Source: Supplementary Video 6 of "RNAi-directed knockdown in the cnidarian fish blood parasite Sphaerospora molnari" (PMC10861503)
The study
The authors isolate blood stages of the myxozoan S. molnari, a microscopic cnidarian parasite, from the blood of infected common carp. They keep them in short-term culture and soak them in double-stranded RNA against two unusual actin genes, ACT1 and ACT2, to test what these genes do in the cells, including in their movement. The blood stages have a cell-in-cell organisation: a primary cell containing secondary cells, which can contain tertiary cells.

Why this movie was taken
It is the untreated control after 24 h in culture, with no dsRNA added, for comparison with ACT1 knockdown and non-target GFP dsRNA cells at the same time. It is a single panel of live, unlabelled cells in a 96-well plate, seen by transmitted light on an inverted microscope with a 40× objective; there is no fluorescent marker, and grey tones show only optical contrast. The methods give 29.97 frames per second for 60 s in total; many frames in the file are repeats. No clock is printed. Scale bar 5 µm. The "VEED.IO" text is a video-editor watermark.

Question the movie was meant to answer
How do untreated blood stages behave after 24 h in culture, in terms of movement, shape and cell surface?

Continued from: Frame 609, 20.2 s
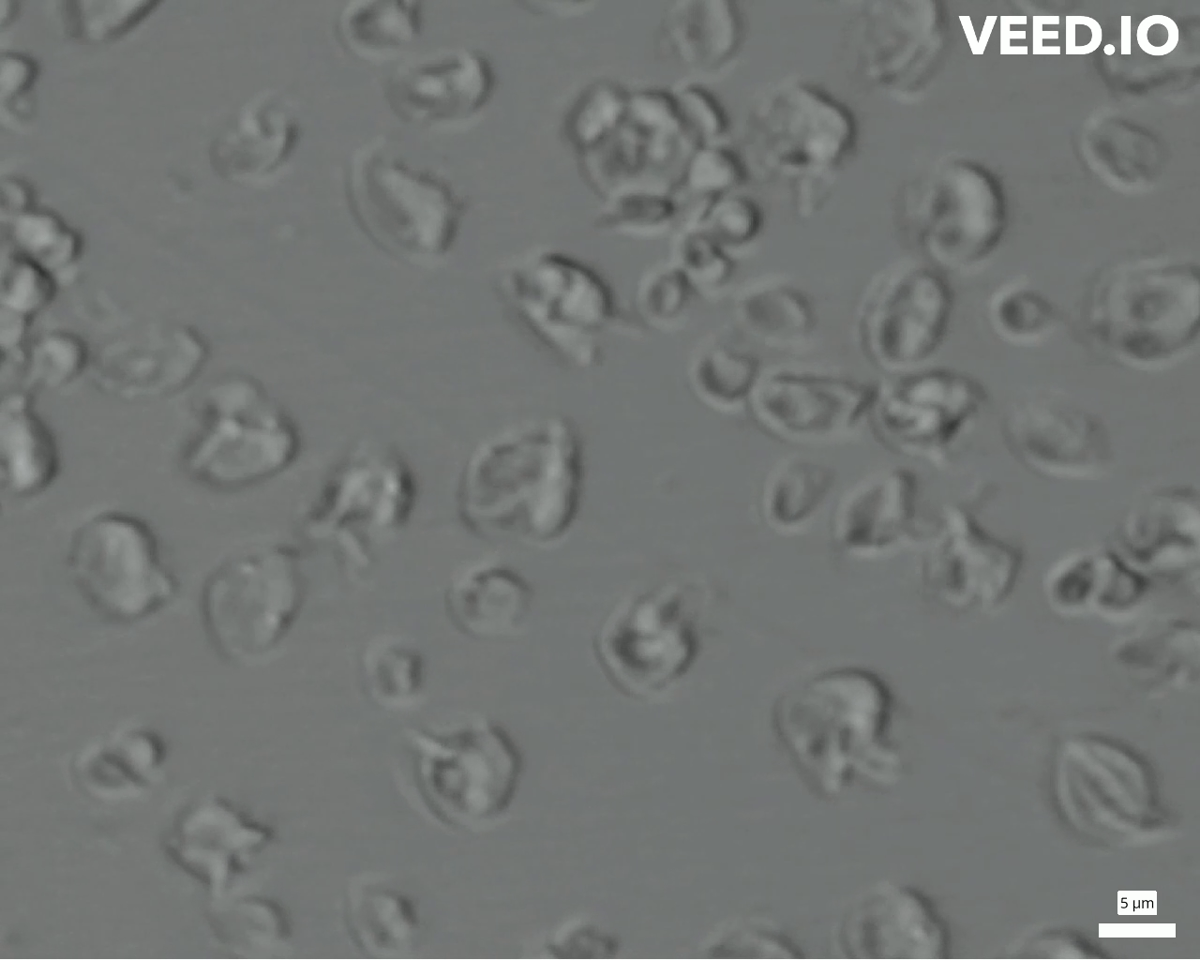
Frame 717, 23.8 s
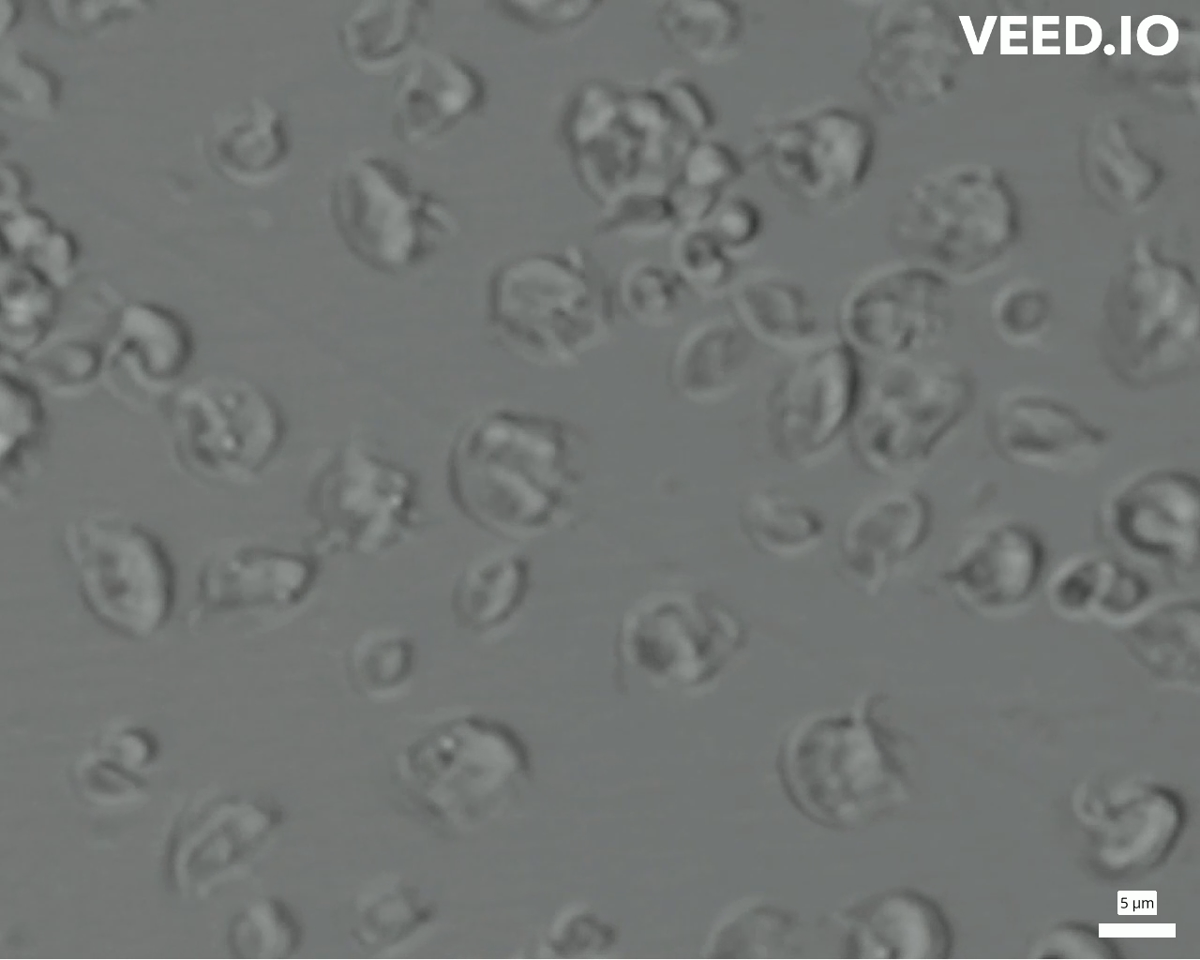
The parasites move their active side progressively around the cell as well as flickering it in place. One large primary cell carries finger-like lobes on its lower flank at 20.2 s, draws them into a single point at its side by 20.8 s, compacts into a pleated body at 22.0 s, and raises thin spikes on its upper side by 23.8 s. That ordered shift, roughly a third of a turn in under 4 s, fits whole-cell turning or a travelling zone of cortical contraction better than random repolarisation.

Another cell re-forms its tail at the same pole after shortening it at 23.2 s, so polarity can outlast the protrusion. A nearby primary cell trades a thin side sheet for a pebbled face by 23.8 s, probably many small folds seen face-on.

The two touching cells part by 21.4 s and meet again by 22.6 s, so their contact was reversible. A neighbouring small disc stays inert.

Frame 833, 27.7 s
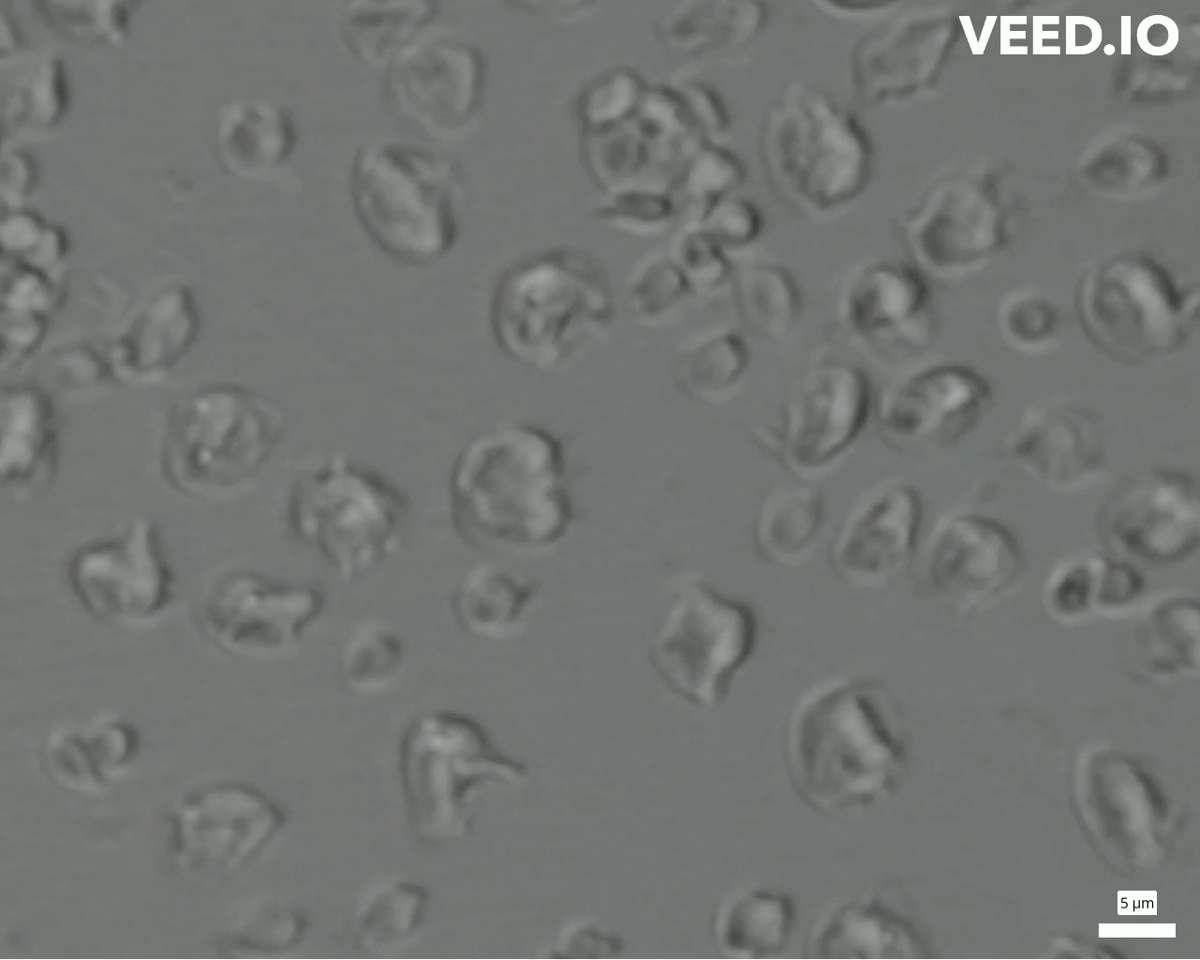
The parasites switch between a taut, rounded surface and a pleated one, keeping cell size much the same, which suggests that they store surplus membrane in folds and gather it repeatedly. One large primary cell is ragged and pointed at 23.8–25.1 s, a nearly smooth disc by 27.0 s, and carries a flap on one flank at 27.7 s. Another stays domed until about 25.7 s, pleats at 26.4 s, then arches by 27.7 s into a body with a beak and a tail, its convex back still smooth. Cortical contraction on the concave side would probably do this.

The pebbled cell supports the face-on reading: by 25.1 s a fringe stands out on its flank, and it bristles widely by 27.0 s.

In a cluster of three touching cells, one stretches against its neighbour at 24.4 s, compacts, and stands clear by 27.7 s. A ring-like inclusion inside it, a secondary cell or vacuole, reappears at 25.1, 25.7 and 27.0 s, so its contents survive this reshaping. The inert disc is unchanged.

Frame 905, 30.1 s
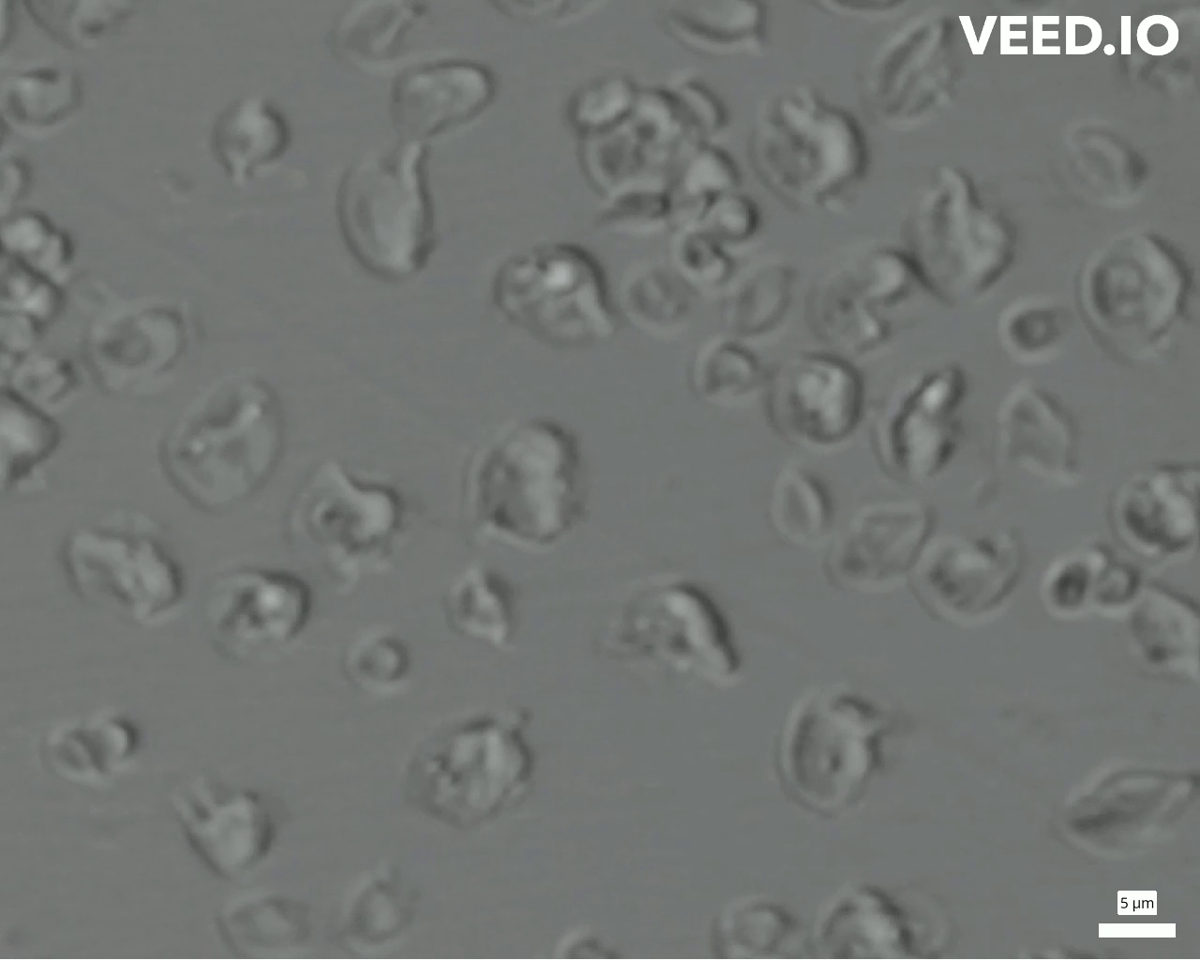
The parasites add whole-cell turning to their folding. One elongated primary cell swings its long axis through roughly a quarter turn, mostly between 27.7 and 28.5 s, and stays lens-shaped as its axis tilts slightly further by 30.1 s. That ordered swing favours rotation over a travelling contraction in this cell, although reshaping along a new axis is not excluded.

Other cells show contraction more clearly. One spreads into a disc about 6–7 µm wide at 28.9 s, collapses to a narrow body by 29.3 s and is a jagged spindle at 29.7 s, probably as its cortex gathers slack membrane. The pebbled cell draws in most of its bristles, is angular at 28.9 s, and by 29.7–30.1 s bears one deep crease along its face that ends in a single horn, so many small folds seem to have given way to one large one.

A bean-shaped cell curves, then draws one end into a neck that reaches its neighbour by 29.7–30.1 s. Its narrowing suggests local squeezing, but whether they adhere is unclear. The small disc is still nearly round.

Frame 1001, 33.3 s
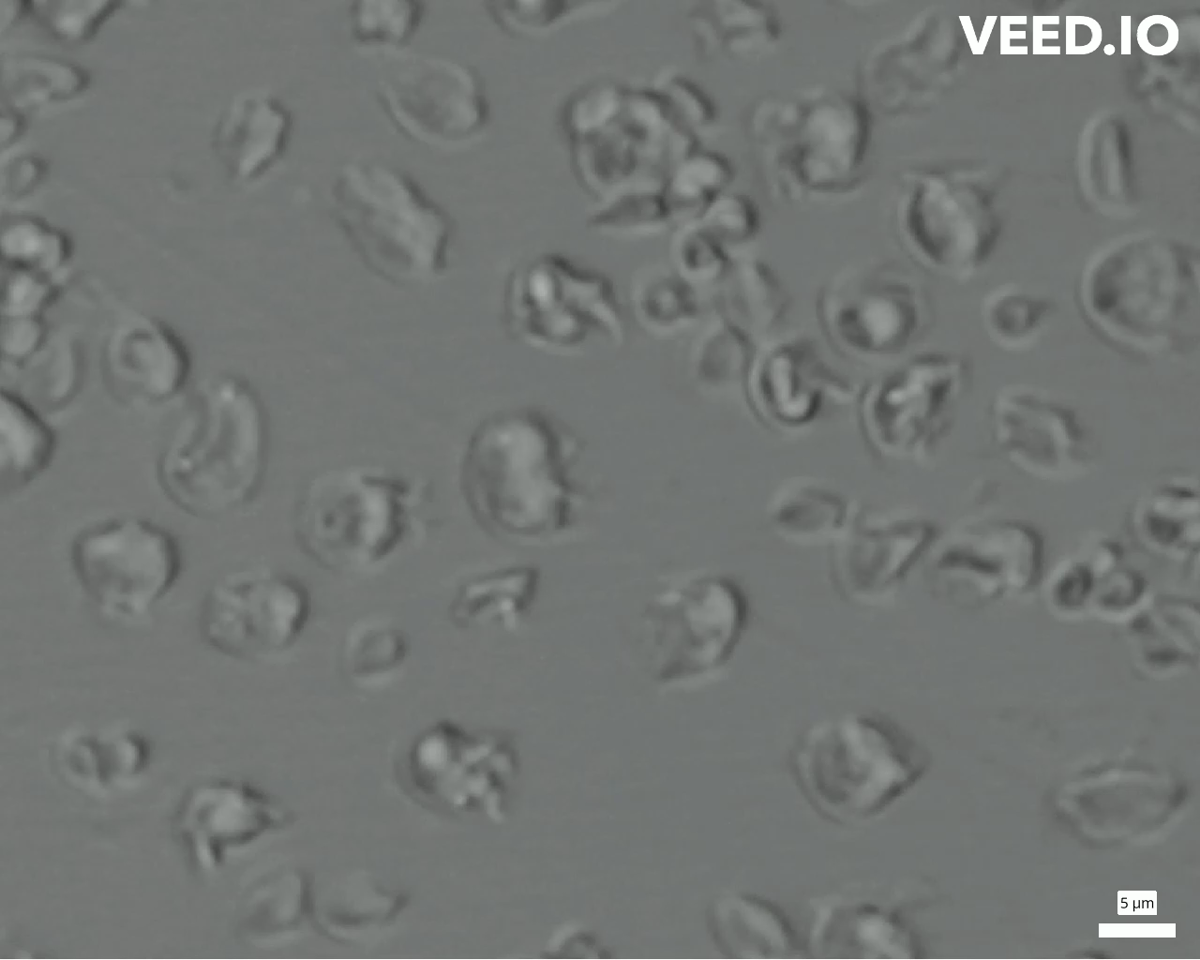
The parasites cycle between spread and gathered states while some keep their polarity. Near the field's centre, one primary cell opens from a narrow spindle at 30.1 s into a pale, broad disc at 30.6 s, is compact with spikes by 31.7 s, spreads again at 32.2 s and is gathered by 32.7 s. Its spikes return on the same side, so one cortical region probably contracts repeatedly, although tilting could add to the change in breadth. A lower neighbour keeps a rounded back from 30.6 to 33.3 s while its opposite flank alternates between point and fringe.

A small cell about 4 µm across is a smooth disc from 30.6 to 31.7 s, then grows spikes and folds into an angular bracket by 33.3 s. The disc that had seemed inert also draws out, into a short teardrop from about 32.2 to 33.3 s. Smoothness can therefore be a pause in a motile stage, which weakens the case for calling such discs host cells.

The necked cell is clear of its neighbour by 30.6 s, so that contact made no lasting bond. The large cluster's core stays together.

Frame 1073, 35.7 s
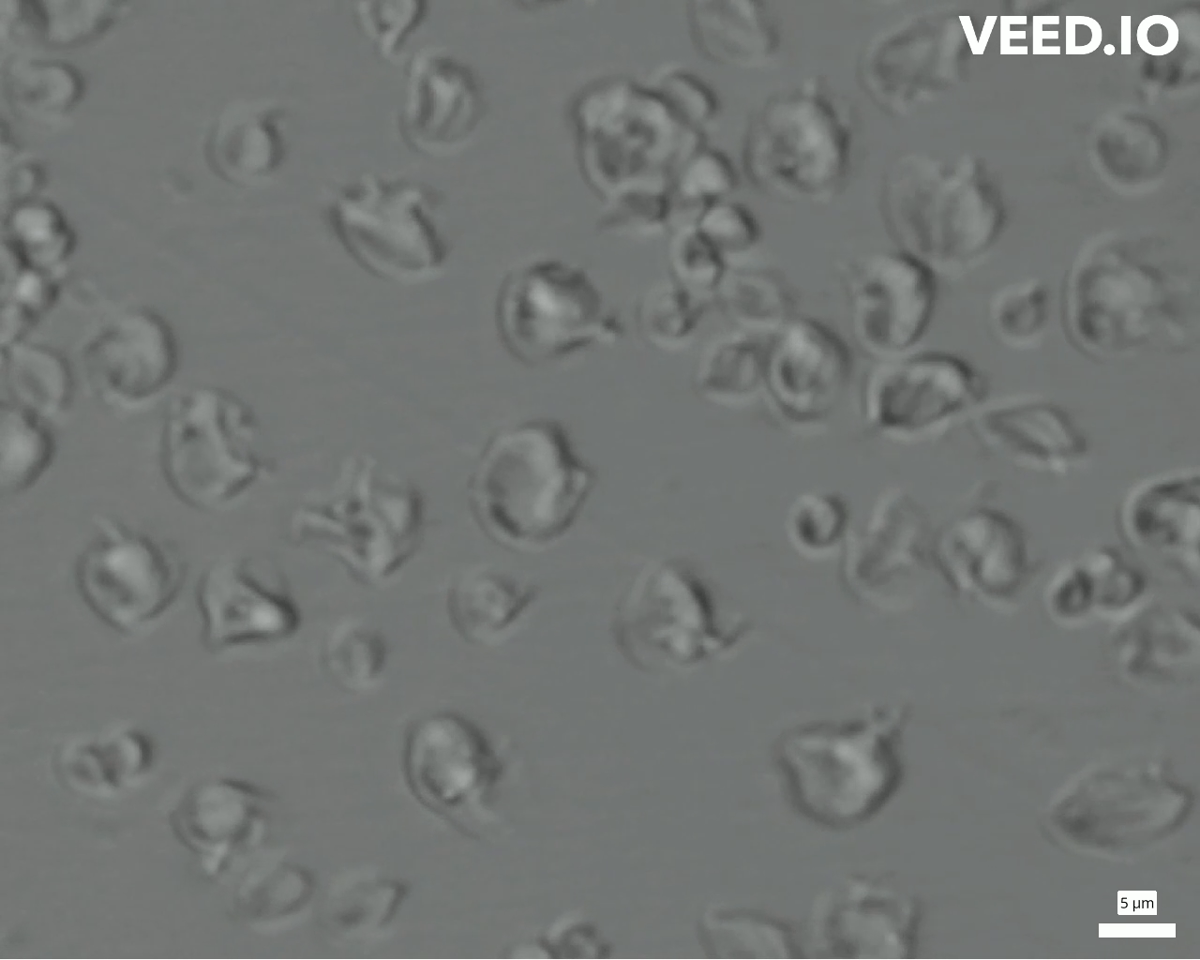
The parasites shift their active sides independently and in different directions. In a primary cell below the field's centre, the protruding side moves from the lower left at 33.3 s, over the top by 34.9 s, to a tail at the lower right by 35.7 s, with the back then smooth where the fringe had been. A large cell beyond it shifts its point less far and the opposite way. Shared swirling flow would hardly do this, so internally driven turning or travelling zones of cortical contraction are more likely.

Another cell keeps its pole, alternating between fringe and tail, with long tails at 33.7 and 34.5 s, probably by gathering the same membrane differently. A pleated cell beside the cluster unfolds between 35.3 and 35.7 s into a smooth-rimmed oval, further support for stored membrane.

One smaller cell changes from a rod to a lens, then to a round disc of similar diameter, which fits a flattened cell tumbling better than reshaping. The paired small bodies barely change.

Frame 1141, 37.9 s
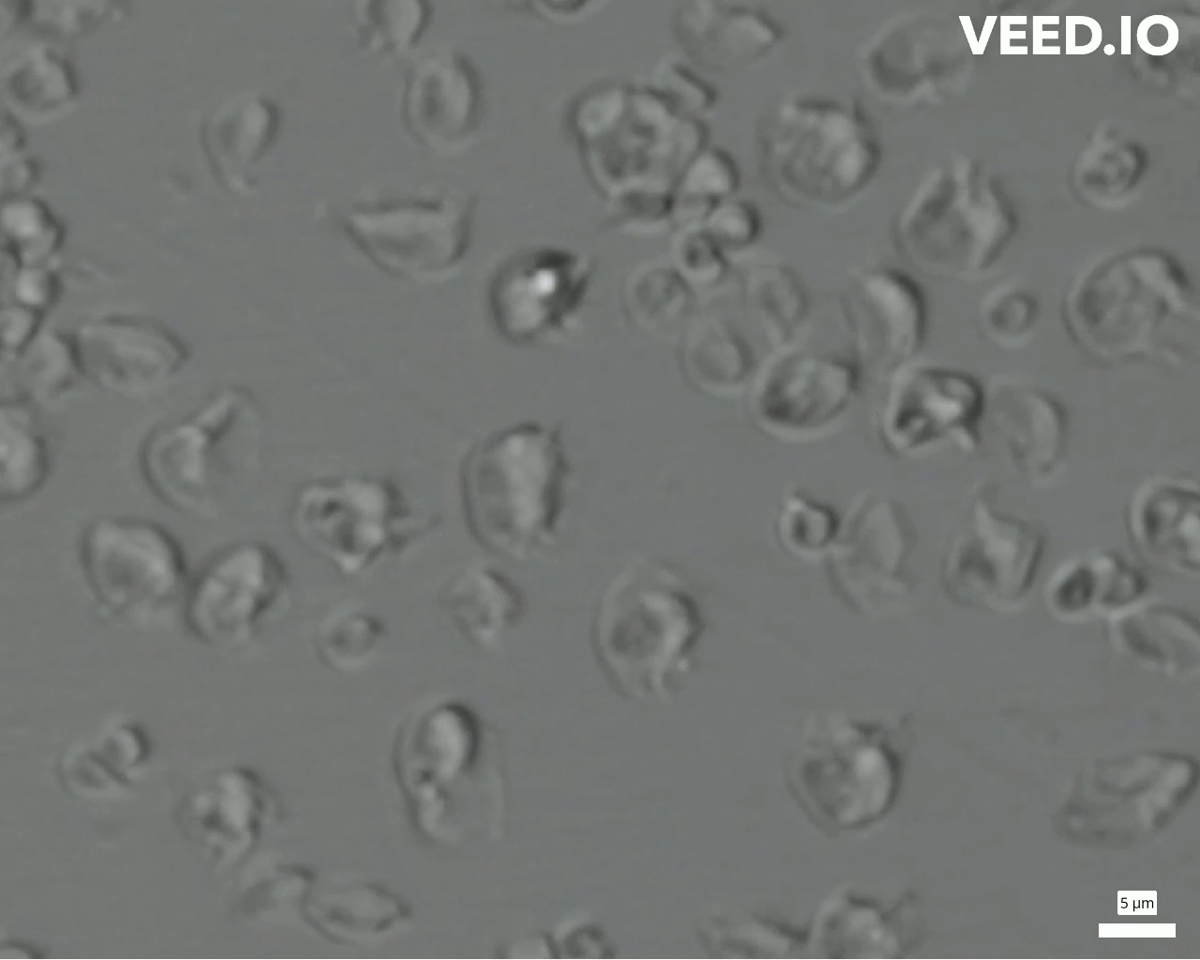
The parasites' tails and thin sheets now look like two states of the same surface. One primary cell below the field's centre keeps a tail at its lower end from 35.7 to 37.2 s, bending it into a hook, then broadens by 37.9 s, when a faint sheet spans the side of its curved body. A tail is therefore probably a sheet rolled or gathered by cortical contraction, though tilting could also expose the sheet.

Polarity outlasts these changes elsewhere. One cell keeps its convex back while its fringed flank smooths into a nearly straight edge with a point at each end, and a larger one ruffles the same flank throughout. The many-armed cell instead loses its long arms on one side and ends with a point opposite.

A small, ring-like cell stays rounded until 36.8 s, then holds short points from 37.2 s, again showing that smoothness can be a pause. The paired bodies and cluster core remain unchanged.

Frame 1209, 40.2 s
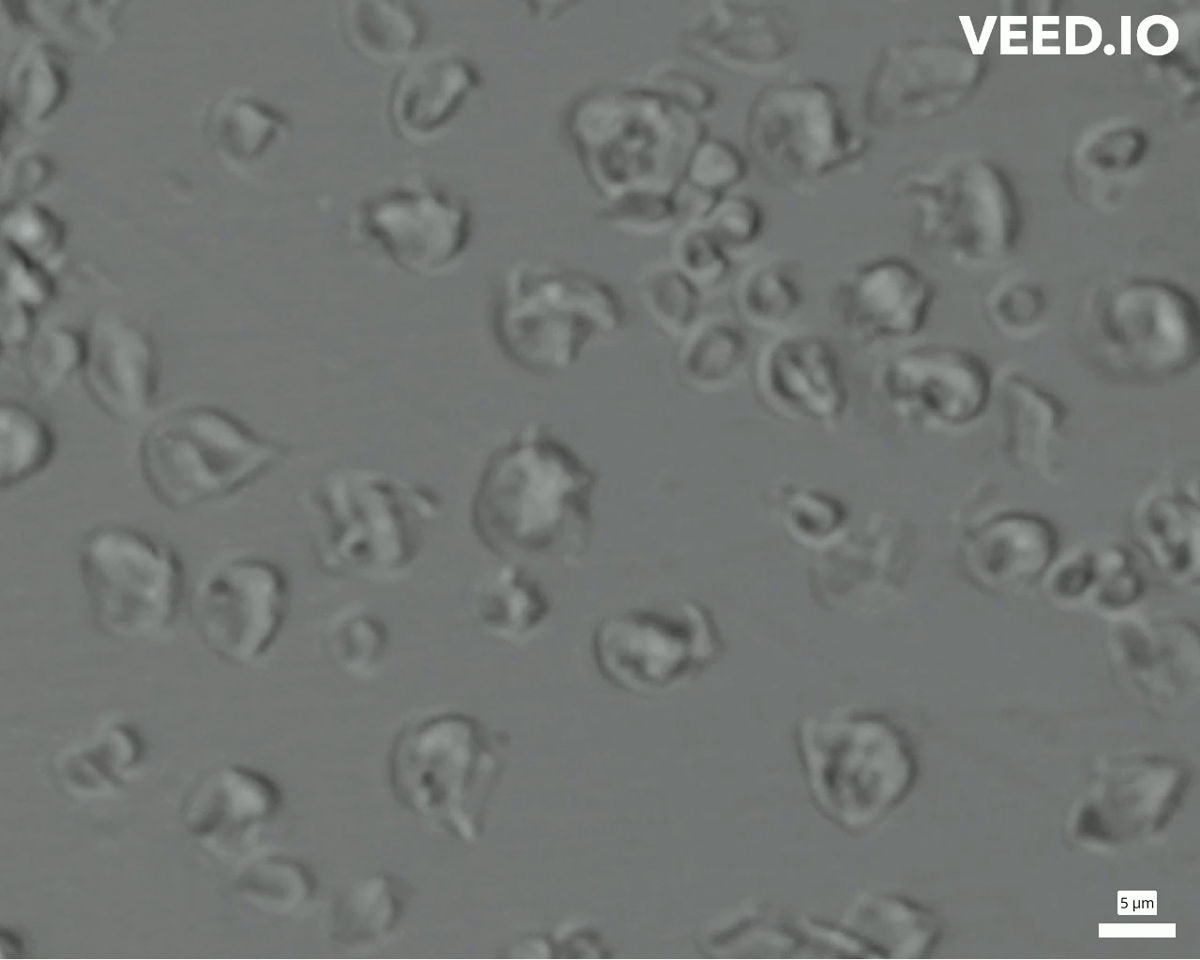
The parasites now show sheet-to-tail conversion in the reverse direction, which strengthens the idea that both are one surface gathered to different degrees. The cell that had opened a faint side sheet at 37.9 s draws it in by 38.7 s, then carries a tapered tail on that flank from 39.8 s, with pleats running into it at 40.2 s. A large cell near the field's edge goes a step further: it arches over trailing strands from 38.7 s, holds a single tail at 39.8 s and is nearly smooth by 40.2 s. Cortical contraction probably gathers and then takes up this slack membrane, although tilting could hide a fold.

Left of that cell, the spiky cell settles into a smooth back opposite a fringe by 39.4 s and keeps that polarity. The dense, compact cell beside the main cluster opens from about 6 to 8 µm wide, so its strong contrast probably reflected folded thickness. The nearby small disc is still drawn out at 38.3 s but round by 39.8 s, so even this quiet body changes shape; the paired bodies barely change.

